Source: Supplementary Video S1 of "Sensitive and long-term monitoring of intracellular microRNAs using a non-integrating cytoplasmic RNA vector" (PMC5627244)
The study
The authors build fluorescent microRNA reporters on a replication-defective, persistent Sendai virus vector that stays in the cytoplasm, and use them in cells undergoing reprogramming. One of their systems is direct conversion of mouse embryonic fibroblasts (MEFs) towards neurons, driven by a Sendai vector carrying ASCL1, BRN2, MYT1L and NEUROD1, called SeVdp(ABMN).

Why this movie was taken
It is part of the characterisation of the SeVdp(ABMN)-infected MEFs, 12 days after infection. No microRNA sensor is mentioned for this movie. Cells were loaded with the calcium dye Fluo-4 AM (green, brighter when intracellular calcium rises), moved to Ringer's solution and filmed immediately by time-lapse fluorescence microscopy. No added stimulus is described. Single panel, one green channel, 120 frames; the printed clock runs from 0 to 59.289 s, so about 0.5 s per frame. Scale bar 250 µm.

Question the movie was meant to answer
Do the infected cells show changes in intracellular calcium over about one minute, and if so, in which cells, where and how fast?

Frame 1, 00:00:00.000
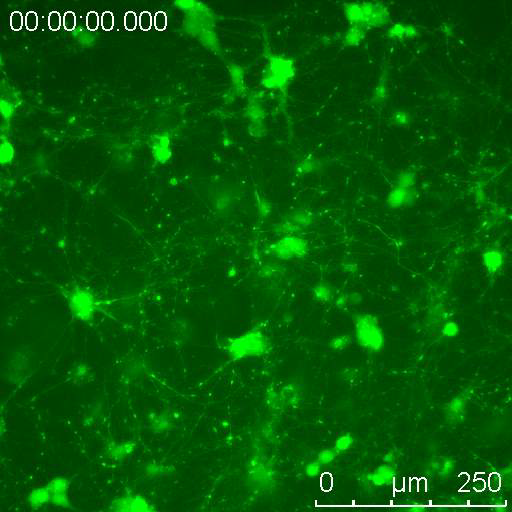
Twelve days after infection, these fibroblasts are being pushed towards a neuronal fate by ASCL1, BRN2, MYT1L and NEUROD1, made from an RNA vector that stays in the cytoplasm. Many cells already look the part: compact bodies send out thin, branching processes, and one cell in the lower centre extends a process for roughly 100 µm through a mesh of fine, beaded neurites. Shape alone does not prove excitability, which is what the calcium recording tests.

In neurons generally, resting cytosolic calcium is held near 100 nM by pumps and exchangers. An action potential opens voltage-gated channels, so calcium rises within milliseconds and takes up to seconds to clear. Fluo-4, trapped inside cells once esterases cleave its AM group, should report this as a fast rise and slower decay. With no stimulus described, any such event would be spontaneous.

This frame gives only a starting level. The brightest bodies may hold more calcium, but they may equally be thicker, clumped or more heavily loaded, and their near-saturated signal could hide further rises. Smooth, round cells without processes may be unconverted or dying. Dimmer cells and neurites have more room to reveal a change, but nothing yet shows who is active.

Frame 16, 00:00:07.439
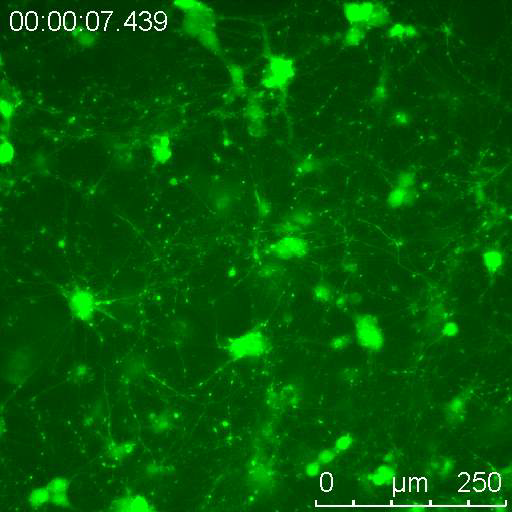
Several cells are already raising and clearing calcium, each on its own schedule. The small cell at the end of the thick process from the elongated cell at the upper edge brightens across its soma within about a second, peaks at 2.0 s and has mostly cleared by 4 s, which fits a spike or short burst opening voltage-gated channels. In the upper-right cluster one body peaks at 0.5, 4.0 and 7.4 s while its neighbour peaks at 3.0 s and rises again by 7.4 s, so touching cells fire separately. A body just above the scale repeats every couple of seconds.

A fine neurite below the star-shaped cell rises more slowly, from about 4.5 s to a peak near 7 s. Beads on the far side of that cell rise with it, so this is probably one fibre passing the star-shaped soma rather than arising from it. A ramp over two seconds or more suggests repeated spikes adding up, though store release could also produce it.

A blurred, probably out-of-focus body at the far end of the long beaded process peaks near 4 s and is still falling, slow enough for store release in a less converted cell. Most large somata look steady, but they are too near saturation to judge.

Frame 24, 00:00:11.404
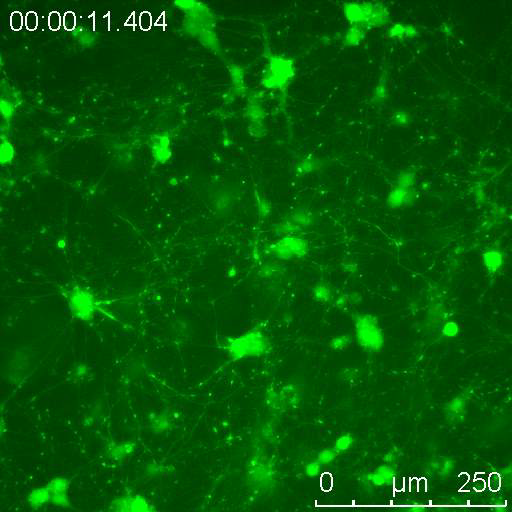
A small round body above the star-shaped cell and a process beside that cell have raised their calcium together. Both climb between 7.9 and 8.9 s, and so does a thin thread running from the round body to the star-shaped cell, with a fainter stretch reaching about 100 µm beyond it. The lit structures line up over roughly 200 µm, so they are probably one neuron: the round body is its soma, and its neurite passes the star-shaped cell. The process may therefore not be a dendrite of the star-shaped cell. That would explain why the neighbouring process stays steady, although the contact is hidden by the saturated soma and coupling between two cells is not excluded.

The process loses about half its added signal within three seconds while the round body has barely begun to fall at 11.4 s. Thin neurites have more membrane per volume, so pumps and exchangers empty them faster than a soma.

The fine neurite below has meanwhile dimmed from its peak, as an independent, reversible transient. In the upper-right cluster the first body falls and peaks again at 11.4 s, about four seconds after its last event. A small round cell in the lower right also begins to fire at about 11.4 s.

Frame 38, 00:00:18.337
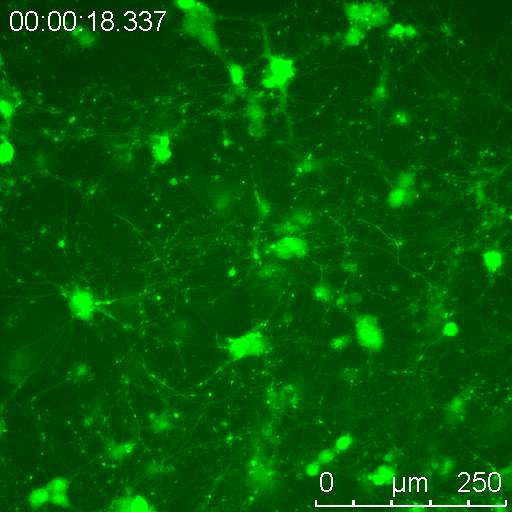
The small cell at the end of the thick process has fired its second visible calcium transient, 16 s after the first. It starts to rise at 17.8 s and is bright across its soma at 18.3 s, while the elongated cell it adjoins stays steady. A rise within about a second again fits spike-driven entry, though synaptic input or store release could produce it.

Other cells fire in the same seconds on different schedules. One upper-right cluster body peaks at 15.4 s and is low by 18 s, the trough of a cycle of about four seconds; its neighbour peaks at 14.4 s. Beaded neurites hundreds of micrometres away, including spots beside the elongated cell and across the right side, brighten with the first body in each cycle. They are probably varicosities on its axon, filling with calcium as each spike or burst passes. The small round cell in the lower right fires at 11.4, 13.4 and 15.4 s.

The round body above the star-shaped cell is still clearing, with half its rise lost by about 16 s, whereas its process is back near the starting level. Its fall is the slow end of a transient, so dye leakage is unlikely. Firing is therefore frequent but not synchronised across the culture.

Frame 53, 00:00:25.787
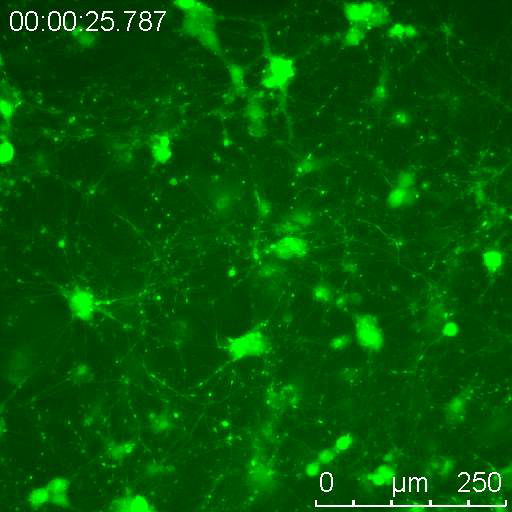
The small cell at the end of the thick process has cleared its calcium load. It loses half the added signal in about one second and most of it within two and a half, by 20.8 s, and stays low to 25.8 s. Its first transient had the same shape, so each is probably one spike or a short burst followed by pumps and exchangers restoring rest. Store release in non-neuronal cells often lasts longer, so it is less likely but not excluded.

The upper-right cluster keeps firing in brief pulses. One body peaks at 19.3, 22.8 and 24.8 s and falls between, while its neighbour is silent for about ten seconds and then fires at 24.8 s. Each body keeps its own beaded neurites in step with it, which argues that two neurons are firing, with one coincidence at 24.8 s, and not that the cluster shares one signal. The first body's pulses reach neurites some 580 µm away within one half-second frame. Calcium waves between astrocytes in culture travel at about 9 to 23 µm per second (PMC5640625) and would take around 25 s or more, so a propagated electrical spike is much the better explanation.

The small round cell in the lower right fires at 18.8, 22.8 and 24.8 s.

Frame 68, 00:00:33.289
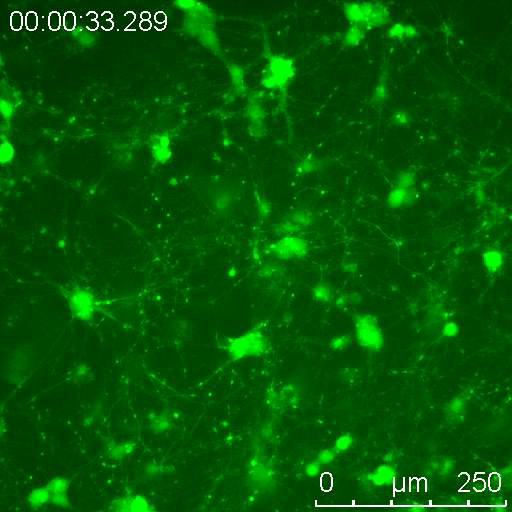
The small cell at the end of the thick process has fired again, about 10 s after its last transient. It is low at 26.8 s, bright across its soma by 27.8 to 28.3 s, mostly cleared by 29.8 s and low at 33.3 s, while the elongated cell it adjoins stays steady. This third event follows gaps of 16 and 10 s and repeats the earlier time course, which strengthens the case for spontaneous spikes or short bursts at irregular intervals. Synaptic input or store release is not excluded.

The small round cell in the lower right has ended a run of seven brief transients. Its last peak is at 26.8 s; within about two seconds it is nearly back to rest, and it then stays silent. A bead nearly 180 µm away fired with it each time and falls silent too, so it probably lies on this cell's neurite. A round, compact shape therefore need not mean an unconverted or dying cell, and the stop may reflect a burst ending through adaptation or loss of input.

The two cluster bodies continue out of step, one peaking at 27.8 and 31.8 s and the other near 30.3 s.

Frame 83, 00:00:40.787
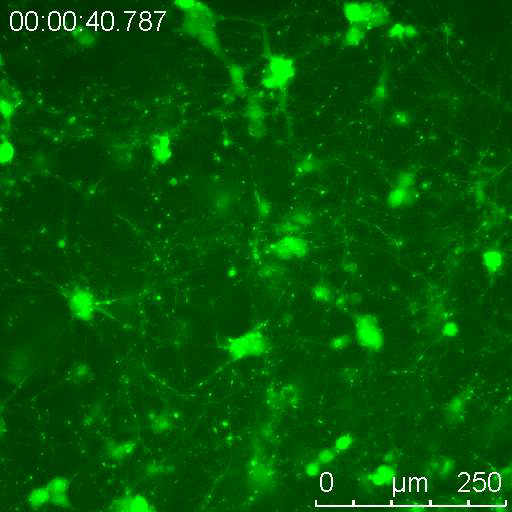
The culture has split into resting and firing cells. The small cell at the end of the thick process stays low from 33.3 to 40.8 s, and the small round cell in the lower right is silent too, but the upper-right cluster and the body just above the scale keep firing. One cluster body peaks at about 35.8 and 40.3 s, each time bright for a second or so and then falling. Its neighbour peaks near 34.3 and 37.8 s. Their alternation means that the cluster as a whole can look steadily bright although neither cell holds its calcium high. Brief, repeated pulses fit spikes or bursts from neurons with intrinsic rhythm or regular synaptic drive better than one sustained store release.

Beaded neurites far from the cluster rise with one body or the other, so the firing probably still travels along two separate axons.

The small cell's earlier gaps of 16 and 10 s were uneven, and it misses an event expected at about 38 s from the shorter gap, so irregular firing remains likely. Steady large somata argue against general dye loss, but their saturated signal could conceal small changes.

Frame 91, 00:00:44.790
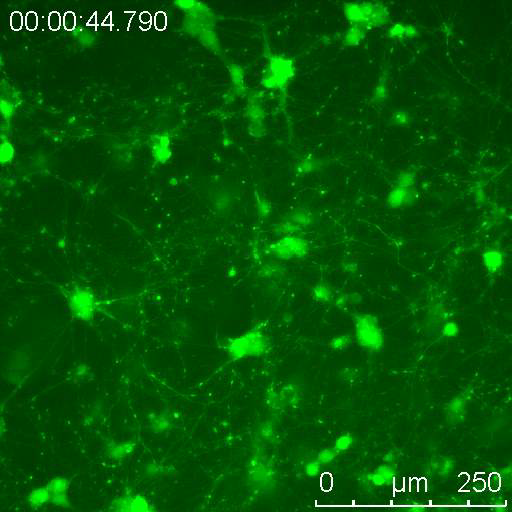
The small cell at the end of the thick process has fired again, after about 14 s of silence. It rises at 42.3 s, is bright across its soma at 42.8 s, has lost half the added signal a second later and is back near rest by 44.8 s. This fourth event keeps the same rapid rise and two-second clearance, so the cell probably gives much the same short discharge each time, at intervals set by chance input or a membrane potential that only sometimes reaches threshold.

A previously steady body below the lower-centre cell fires too. It begins to rise at about 41.5 s, stays high from 42.3 to 43.3 s and is still fading at 44.8 s. The longer plateau suggests a train of spikes or slower calcium release, and one event cannot separate them.

The upper-right cluster bodies remain out of step, one peaking near 41.8 s and the other near 43.8 s, and the body just above the scale rises and falls every two seconds or so; any dimming there is part of its cycle. The small round cell in the lower right stays silent, as it has since about 29 s. Firing thus moves between cells, without a culture-wide burst.

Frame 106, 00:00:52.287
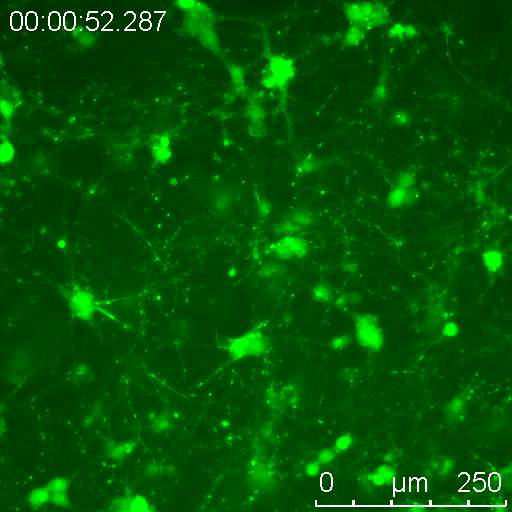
The neuron made up of the small round body and the process crossing the star-shaped cell has fired again, 43 to 44 s after its first event. Body, connecting thread and process are all low at 50.8 s and bright together at 52.3 s, with the lit stretch again reaching beyond the star-shaped cell. The neighbouring process stays steady. Repeating the whole route, and not only one branch, supports a single neuron whose neurite passes the star-shaped cell, over local entry into one of that cell's dendrites. A contact between two cells that always fire together would look the same.

The fine neurite above the star-shaped cell rises earlier, from 48.8 s to a peak at 49.8 s, and is still fading at 52.3 s, so it had its own trigger.

The small round cell in the lower right ends about 19 s of silence with brief transients at 45.8 and 50.3 s, so it had not lost excitability. One upper-right cluster body pauses for six seconds before firing at 49.8 s, longer than its usual four; its neighbour fires near 46.5 and 50.3 s. A small loss of brightness across the field near 45 s affects cells and background alike and is not calcium clearance.

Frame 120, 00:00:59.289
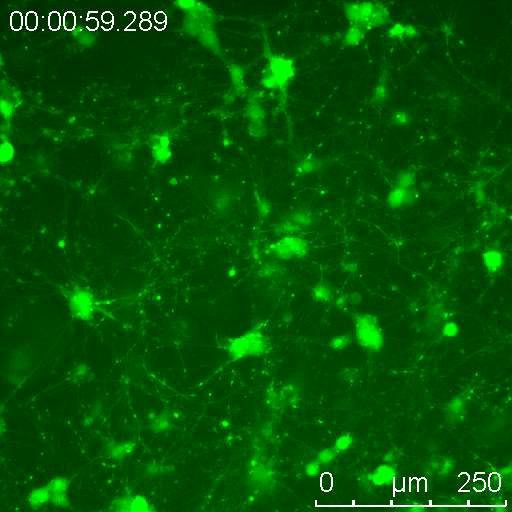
The small cell at the end of the thick process has fired its fifth calcium transient, about 10 s after the fourth. Its soma is bright at 53.3 s and largely cleared by 54.8 s, while the elongated cell it adjoins stays steady. Its four intervals are about 16, 10, 14 and 10 s, irregular but without a long silence, which fits occasional spikes or short bursts; synaptic input or store release remains possible.

The process crossing the star-shaped cell again loses half its signal in about three seconds, while the round body at its other end takes more than six. The fine neurite above also dims. The small round cell in the lower right fires at 57.8 s, and the body just above the scale pulses to the end. One upper-right cluster body fires at 54.3 s and then stays low, while its neighbour fires near 53 and 56.8 s.

Over the minute, individual cells therefore fire repeatedly on separate schedules, and distant neurites light with particular somata. Such long, near-simultaneous spread is strong evidence for propagated spikes and emerging neuronal excitability. Calcium alone does not prove working synapses, and saturated somata may hide more activity.

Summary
Fibroblasts driven towards a neuronal fate by ASCL1, BRN2, MYT1L and NEUROD1 have compact bodies and fine, branching processes by day 12. Fluo-4 shows that a minority, about ten visible bodies, raise and clear calcium without a described stimulus, most of them repeatedly. In neurons generally, spikes open voltage-gated channels, and pumps and exchangers then restore rest.

The small cell at the end of the thick process fires five times, at 2.0, 18.3, 28.3, 42.8 and 53.3 s, losing half its added signal in about a second. Two adjoining bodies in the upper-right cluster pulse about every four to five seconds, out of step with each other, and a body just above the scale about every two. A small round cell in the lower right fires a run of seven between 11.4 and 26.8 s, rests for 19 s and resumes. A round body and a process crossing the star-shaped cell fire together at about 8.5 and 52 s and clear over several seconds. Beaded neurites up to about 580 µm away rise with particular somata, so axons are probably carrying the activity. Different cells fire at different times, and no culture-wide burst or quiet phase occurs.

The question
Yes: the infected culture changes its calcium within a minute, in about ten cell bodies and in long neurites. Somatic rises take about a second or less. Brief transients lose half their signal in one to two seconds; the process crossing the star-shaped cell takes about three and its round body six to seven. A few bodies change more slowly, such as the blurred one that peaks near 4 s and takes about ten seconds to clear. Signals reach sites about 580 µm from a cluster body within one half-second frame, far faster than the 9 to 23 µm per second of calcium waves between cultured astrocytes (PMC5640625) and compatible with axonal spikes, at mostly 0.3 to 1.2 m per second in cultured axons (PMC5561146). Half-second sampling cannot measure that speed or count spikes, saturated somata may hide activity, and raw brightness gives no concentration. With no uninfected control, cell-type marker or channel blocker described, the movie cannot prove neuronal identity or synapses.

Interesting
1. One upper-right cluster body pulses in step with beads on several branching neurites that cross most of the field, while its neighbour matches a different set. This suggests two separate axons carrying each cell's spikes, about 12 days after infection. I am confident in the shared timing and fairly confident that each set is one axon, although parts of the links to the somata are too faint to trace. Single-cell dye filling, faster imaging and tetrodotoxin would test it.

2. The small round body and the process at the star-shaped cell fire together twice, joined by a thread that lights with them. The process is probably this small neuron's neurite passing the star-shaped cell, and not that cell's dendrite; confidence is moderate to high, because the crossing is hidden by saturation. Another small body about 400 µm away fires at both times too, as a further part of the same neuron or a connected cell. Sparse membrane labelling, lower exposure and gap-junction or synaptic blockers would separate these.

3. Firing patterns differ strongly, from pulses every two to five seconds, through a run followed by rest, to single slow events. This may reflect different maturity, different induced subtypes, or residual fibroblast or glia-like signalling in the slowest bodies. The contrast is sure, its cause is not. Staining the same cells afterwards for TUBB3, MAP2 and fibroblast markers, with tetrodotoxin, calcium-free medium or store depletion, would test it.

